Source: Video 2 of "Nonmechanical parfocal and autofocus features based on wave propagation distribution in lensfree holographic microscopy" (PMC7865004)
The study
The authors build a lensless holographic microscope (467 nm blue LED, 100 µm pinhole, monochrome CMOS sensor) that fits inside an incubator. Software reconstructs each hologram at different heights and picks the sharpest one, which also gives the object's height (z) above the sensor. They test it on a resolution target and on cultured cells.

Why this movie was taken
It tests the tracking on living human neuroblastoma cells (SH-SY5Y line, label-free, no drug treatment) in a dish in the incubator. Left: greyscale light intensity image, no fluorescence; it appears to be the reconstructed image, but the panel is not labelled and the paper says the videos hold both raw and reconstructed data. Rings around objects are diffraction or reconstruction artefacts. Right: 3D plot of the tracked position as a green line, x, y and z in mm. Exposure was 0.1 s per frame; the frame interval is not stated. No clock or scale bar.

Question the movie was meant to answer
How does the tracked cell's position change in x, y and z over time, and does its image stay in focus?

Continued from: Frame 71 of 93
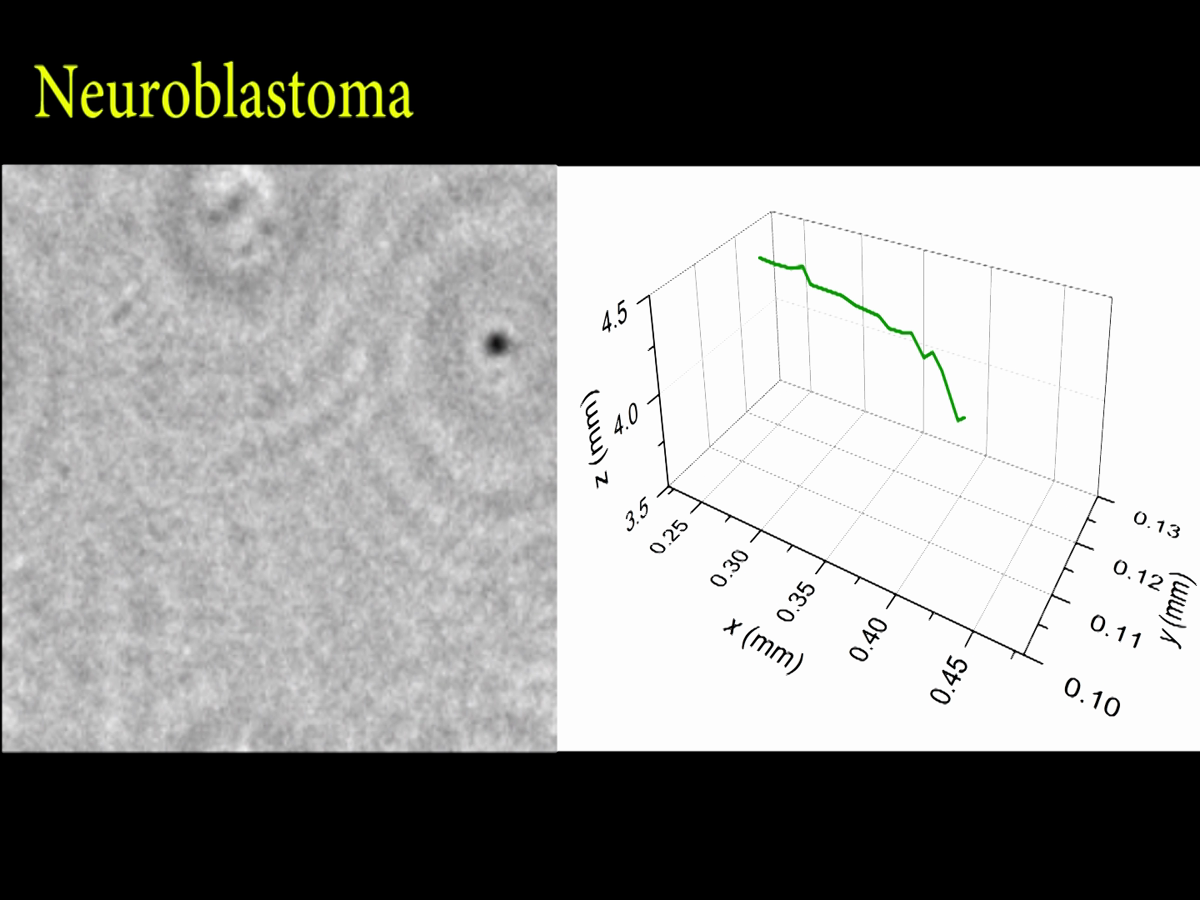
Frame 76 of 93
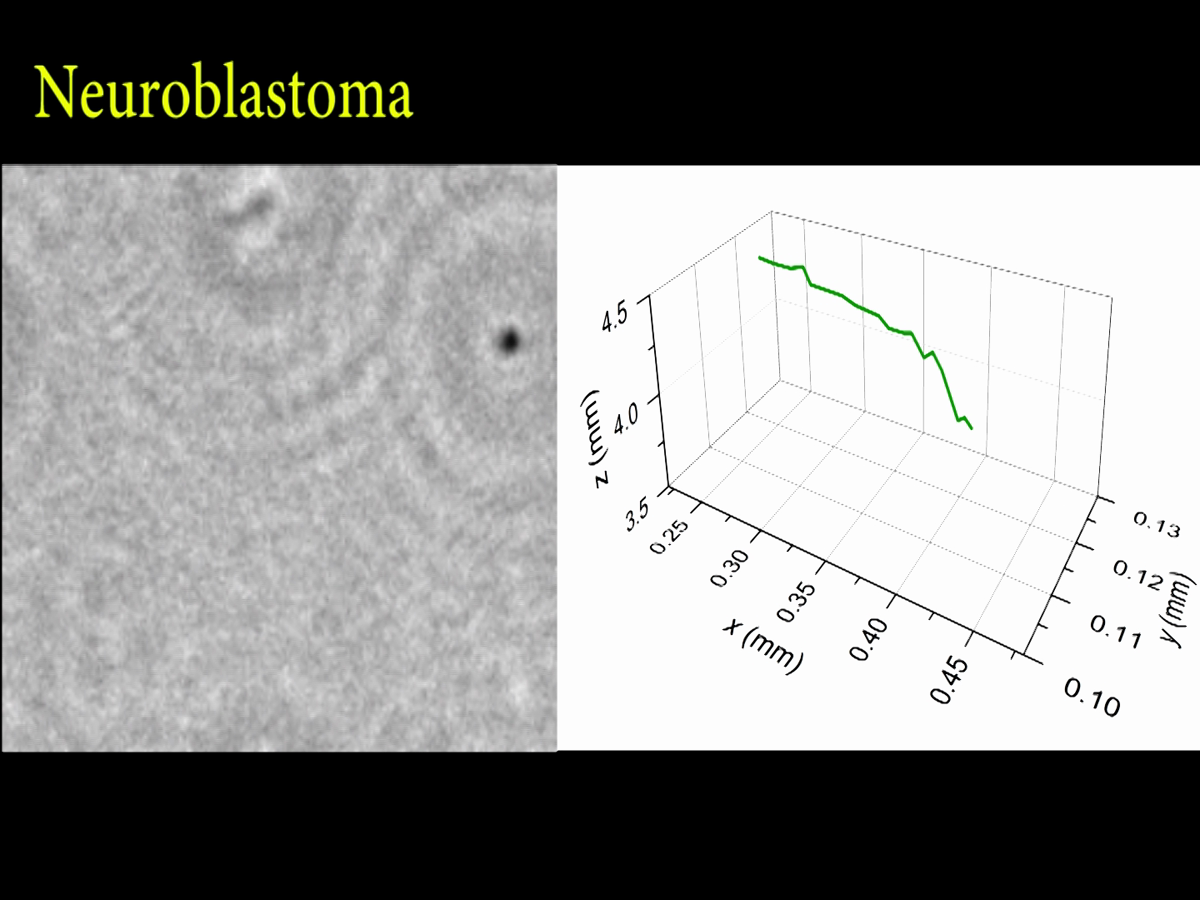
The cell is carried on along x at a steady height, now about 0.1 mm lower than at the start. The new track segment adds 9 µm in x and slopes down on the plot, but about 2 µm of drift across the path accounts for that slope; the height changes by no more than about 20 µm. Part of the large drop at frame 66 has therefore been kept for two steps, which favours some real descent. The cell's travel has eased from about 14 µm per update early on to 9 or 10 µm, but contact with a surface is not shown.

The cell's image advances about 11 µm, with close to 2 µm across its path. It remains dark and compact, nearly round, with no neurites or spreading. The blurred neighbour moves about 18 µm along a similar heading, at the pace it has kept since frame 41, so the medium as a whole has not slowed; the flow around the cell has. That is what uneven flow would do to a cell sinking into, or drifting through, a slower layer.

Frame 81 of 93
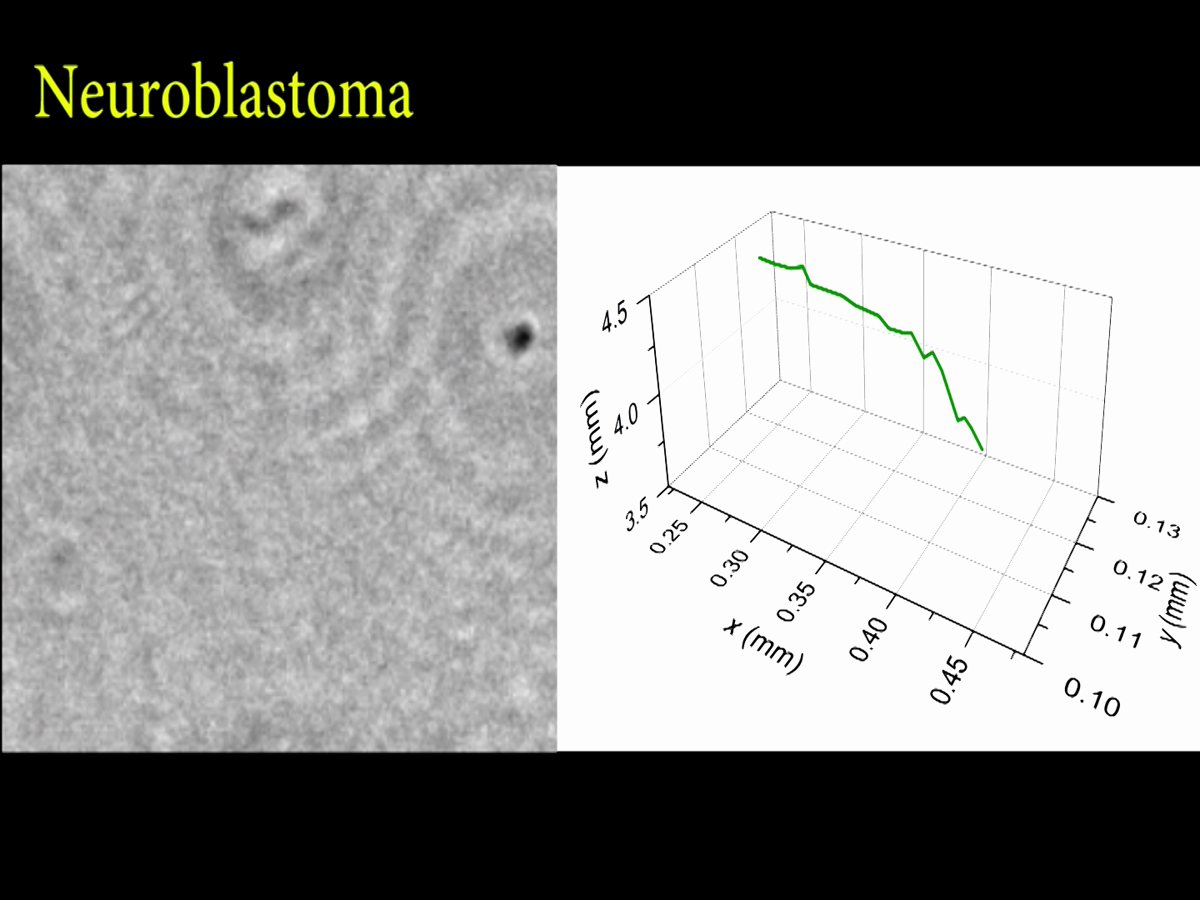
The medium still carries the cell slowly along x, with little change in height. The new track segment adds about 9 to 10 µm in x and looks like a steep fall, but 2 µm of drift across the path accounts for most of it; the remaining fall is about 30 µm, within the scatter of the readings.

The cell's image moves about 9 µm, with 2 µm across its path. The blurred neighbour travels about 17 µm and moves the opposite way across the flow, so the two approach each other, as in non-uniform flow.

The neighbour's outer rings are more closely spaced than the tracked cell's. If both sets are mirror-image rings left by the reconstruction, the neighbour lies nearer the sensor, perhaps 1.5 to 2 mm lower. The lower fluid would then be moving faster here, which weakens the idea that sinking takes the cell into slower fluid.

The cell is dark and slightly irregular, with faint shading on its trailing side, which fits tumbling or reconstruction; no neurites are visible.

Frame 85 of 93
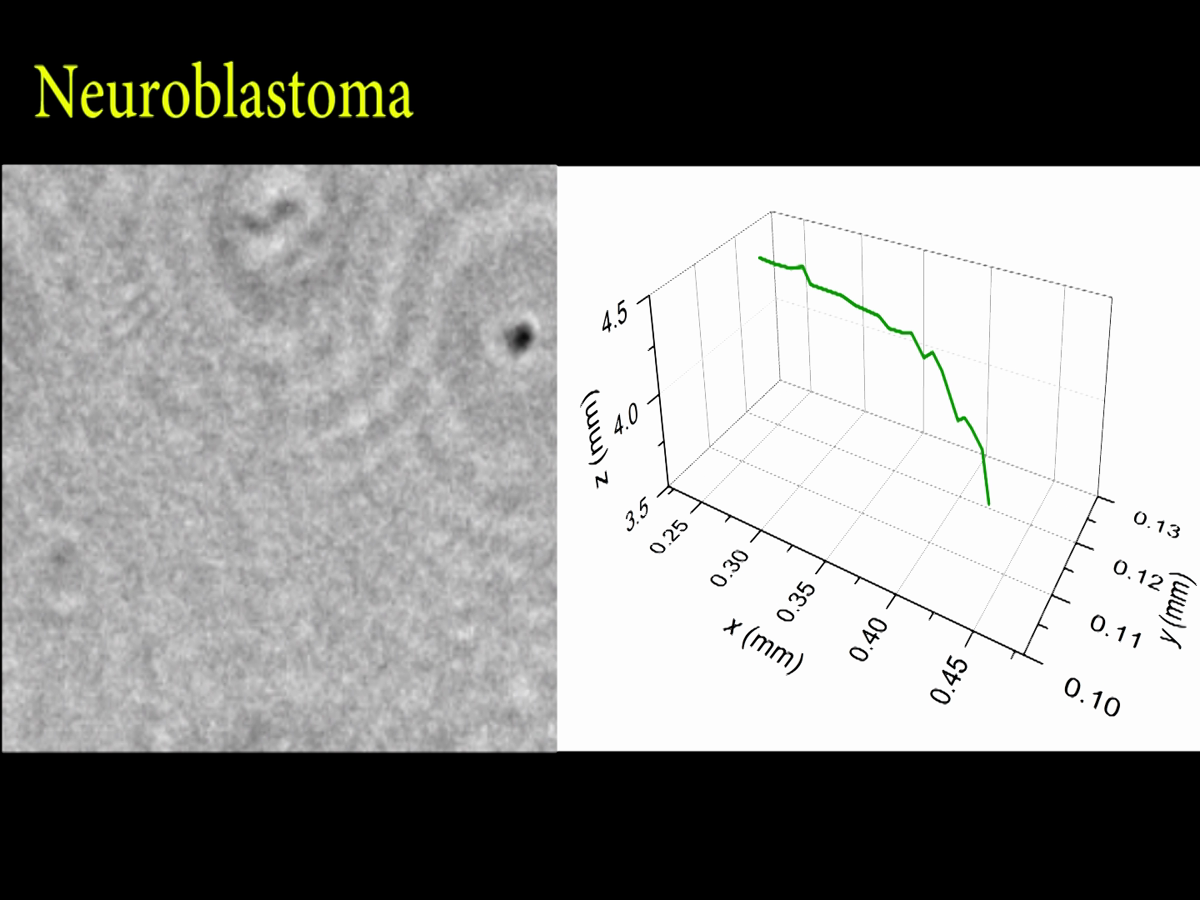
The cell's measured height drops sharply again while it is carried on along x. With drift across the path of 1 to 2 µm allowed for, the new track segment falls by about 185 to 205 µm with roughly 7 to 8 µm of x travel, somewhat less than the last steps. Together with the part of the frame 66 drop that persisted, the height is now about 0.3 mm below the start. That fits a suspended cell and not one crawling on a dish.

Weight alone again explains so uneven a fall poorly, so downflow, a longer interval or a focus error may contribute. A cell nearing the dish should also sink more slowly, because fluid is hard to squeeze out beneath it, so a real drop this large gives no sign of landing yet.

The images of the cell and its neighbour have not updated, so they cannot yet test the drop, the focus or attachment.

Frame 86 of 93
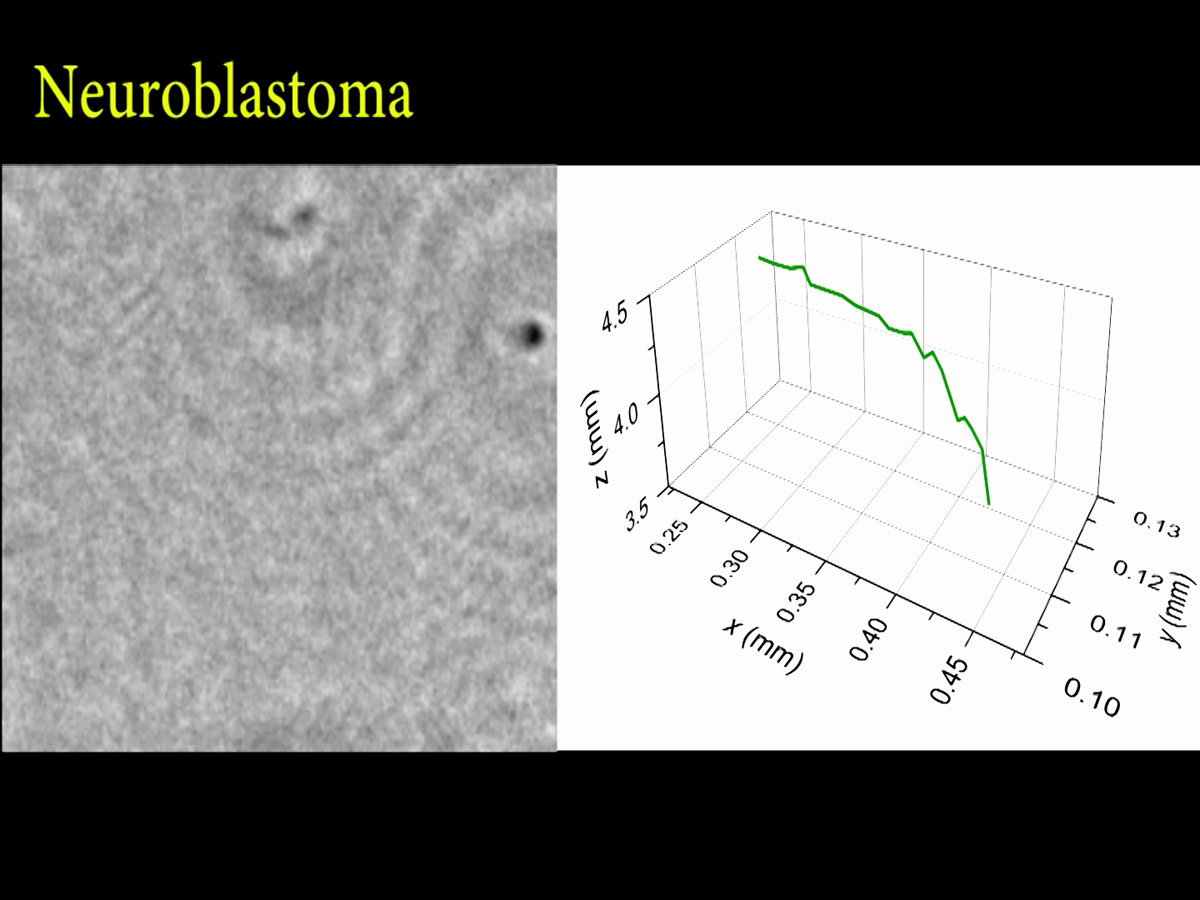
The medium is still carrying the cell along x as a compact, rounded body. Its image has now updated and moves 9 to 10 µm, about two-thirds of a diameter, with nearly 2 µm across its path. The track has not changed since its large drop. With the one-measurement lag, this view belongs to the earlier, small fall of about 30 µm, and its sideways shift shows that most of that segment's slope on the plot was drift across the path. The largest drop remains untested.

The blurred neighbour travels about 19 µm, twice as far, and again moves the opposite way across the flow, closing on the cell's path. Its core looks more compact.

The cell stays dark and sharp, about 14 µm across and rounder than before, so its earlier irregular outline was not the start of spreading. Faint shading remains on its trailing side, as at the last update. It is more likely a reconstruction effect near the edge of the field than a tail, but a small trailing process cannot be excluded.

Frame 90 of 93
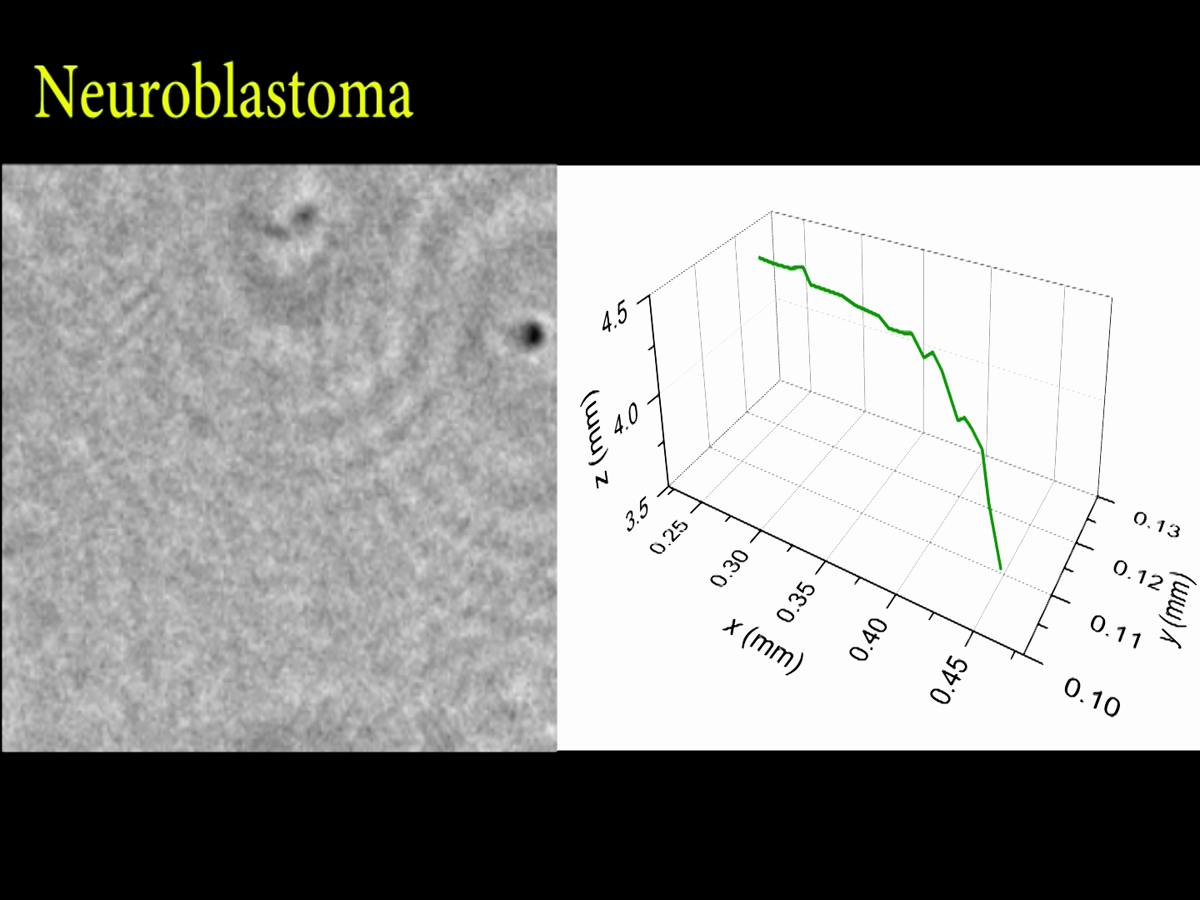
The cell's track drops steeply again while the medium carries it on along x. If the drift across the path continues at its recent rate, the new segment is a fall of about 200 to 250 µm with roughly 10 µm of x travel, bringing the plotted height to about 3.8 mm, half a millimetre below the start. Two such steps in a row make an isolated focus error less likely. They could reflect sinking helped by downflow or longer intervals between measurements, though the size still depends on how far the cell moved across the path, which the image has not yet shown.

The cell's image has not moved on, and the faint shading on its trailing side is unchanged, so it belongs to this view of the cell and is not a fading blend; a reconstruction effect near the field edge remains likeliest. The body remains round, sharp and without neurites, so neither landing nor attachment is shown.

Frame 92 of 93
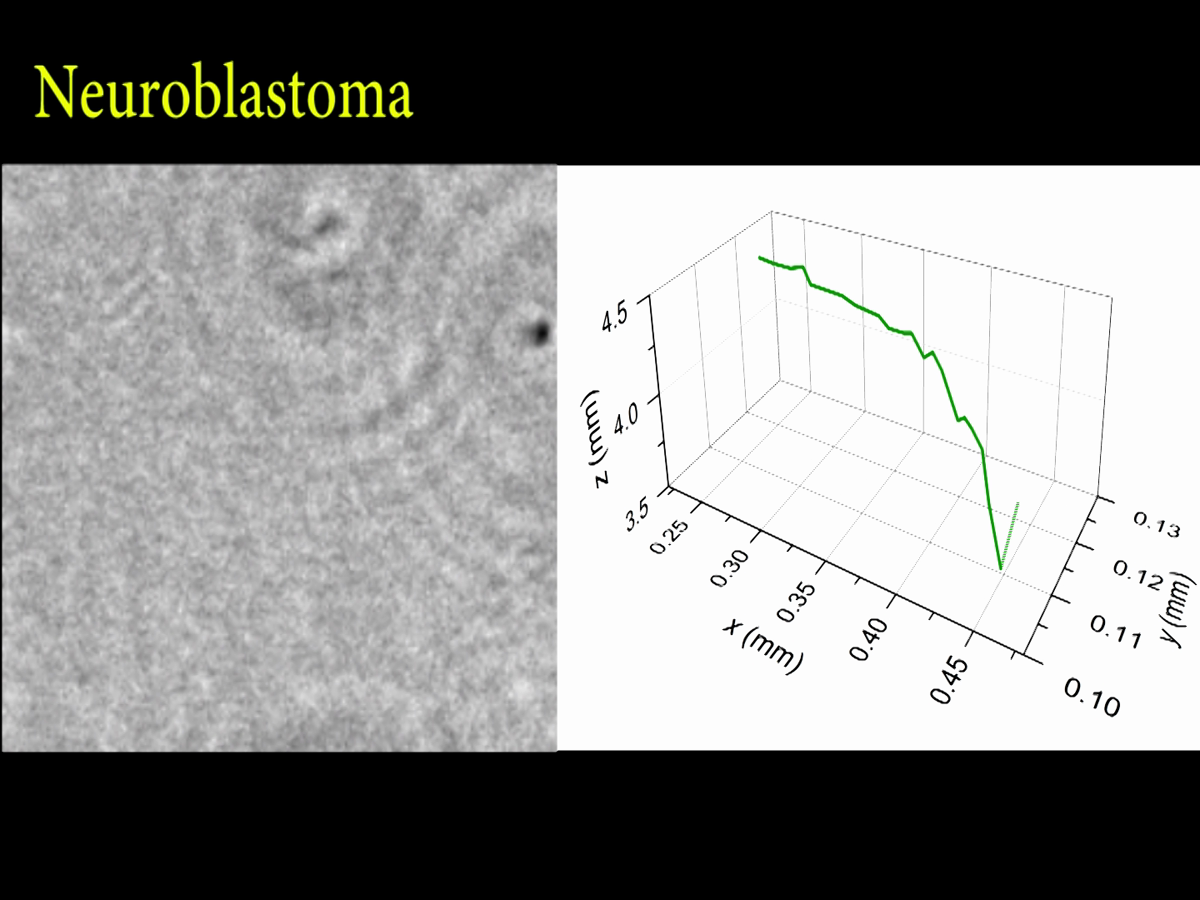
The cell is still being carried sideways by the medium, but its plotted height has become unreliable. Read with the recent drift across the path, the new segment rises by roughly 300 µm with about 9 µm of x travel, cancelling more than the last drop. The cell cannot swim up, and pure y movement would need it to move backward along x. Upflow that abrupt is unlikely, so autofocus error is the better guess: the cell is at the edge of the field, where half of its wide ring pattern is cut off. This undercuts my frame 90 argument that two successive drops made a focus error less likely.

The cell's image advances at least 6 to 7 µm, with about 1 µm across its path. Given the lag, that fits the x step at frame 85 and shows that drop was mostly height. The rings in this view are also the tightest so far, by several percent, which supports the cell itself being lower than at the start. The neighbour travels about 19 µm, again supporting uneven flow. The cell stays compact; its lopsided shading is probably a reconstruction effect, not a tail.

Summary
An SH-SY5Y cell without substrate anchors is moved by fluid flow and its own weight. Over the movie this cell behaved that way: it stayed compact, about 14 µm across, with no visible spread edge or neurite, and the medium carried it along x by roughly 0.22 mm. Real times are unknown, so I use updates. Its step eased from about 14 µm per update to 9 or 10 µm. Two double-length steps (seen in the image at frames 26 and 36) were probably missed measurements, because a neighbour's step was doubled at frame 36 as well. From frame 36, blurred neighbours drifted broadly the same way but farther, at a steady 17 to 20 µm per ordinary update. That supports shared, uneven flow over crawling, and shows that the cell's slowing was not a general decay of the current.

The cell also drifted across its path by about 22 µm, a tenth of its forward travel. This tilts the plotted line downward much as a fall does. Allowing for it, the height stayed level near 4.3 mm, with scatter of a few tens of micrometres, until the drop at frame 66. The cell then probably sank by a few hundred micrometres, in uneven steps. No landing was shown.

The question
Movement along x is clear: about 0.22 mm, slowing gently (frames 1, 26, 51, 76, 92). Movement along y is about 22 µm in all, small at first and nearly 2 µm per update from about frame 71. The image lags the plot by one measurement; matching them separates y from z, to within a few tens of micrometres. Height is level until about frame 61. It then falls by 150 to 230 µm at frame 66, with up to half of that recovered at frame 71, and by about 200 µm at frame 85. The cell's rings tighten in the matching views (frames 71 and 92), which independently supports a lower cell. The last two height steps, a further drop and a rise of about 300 µm at frame 92, have no matching image and are the least trustworthy. The cell's image stays in focus throughout: its edge is never clearly soft, and it only broadens by about a tenth in some views (frames 51, 61 and 66), the first two after high height readings. At frame 92 it is still dark but lopsided at the field edge. Without a clock, speeds cannot be given.

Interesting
First, the neighbour travels about twice as far as the cell and the two approach each other across the flow (frames 51 to 92). Its more closely spaced rings suggest it lies lower, perhaps by 1.5 to 2 mm. This could mean sheared or converging flow at different depths, which would shape where cells land and meet. I am fairly sure of the unequal motion, less of its cause. Timed tracking of inert beads at several heights would test it.

Second, the cell remains round throughout. It could be viable and waiting to attach, in mitosis, or dying after losing adhesion (anoikis). SH-SY5Y cultures do contain a free-floating population whose importance is disputed (PMC9326679). The movie cannot distinguish these, so my confidence in any one is low. Annexin V, a viability dye and a DNA stain, followed by tracking to the dish, would help.

Third, the neighbour's core looks elongated, perhaps two-lobed (frames 76 and 92). It might be a cell pair, a dividing cell or debris; SH-SY5Y cells can adhere to each other and clump (PMC9326679). My confidence is low because it is out of focus. Reconstructing the same holograms at its own height, with a nuclear stain in a repeat, would test this.

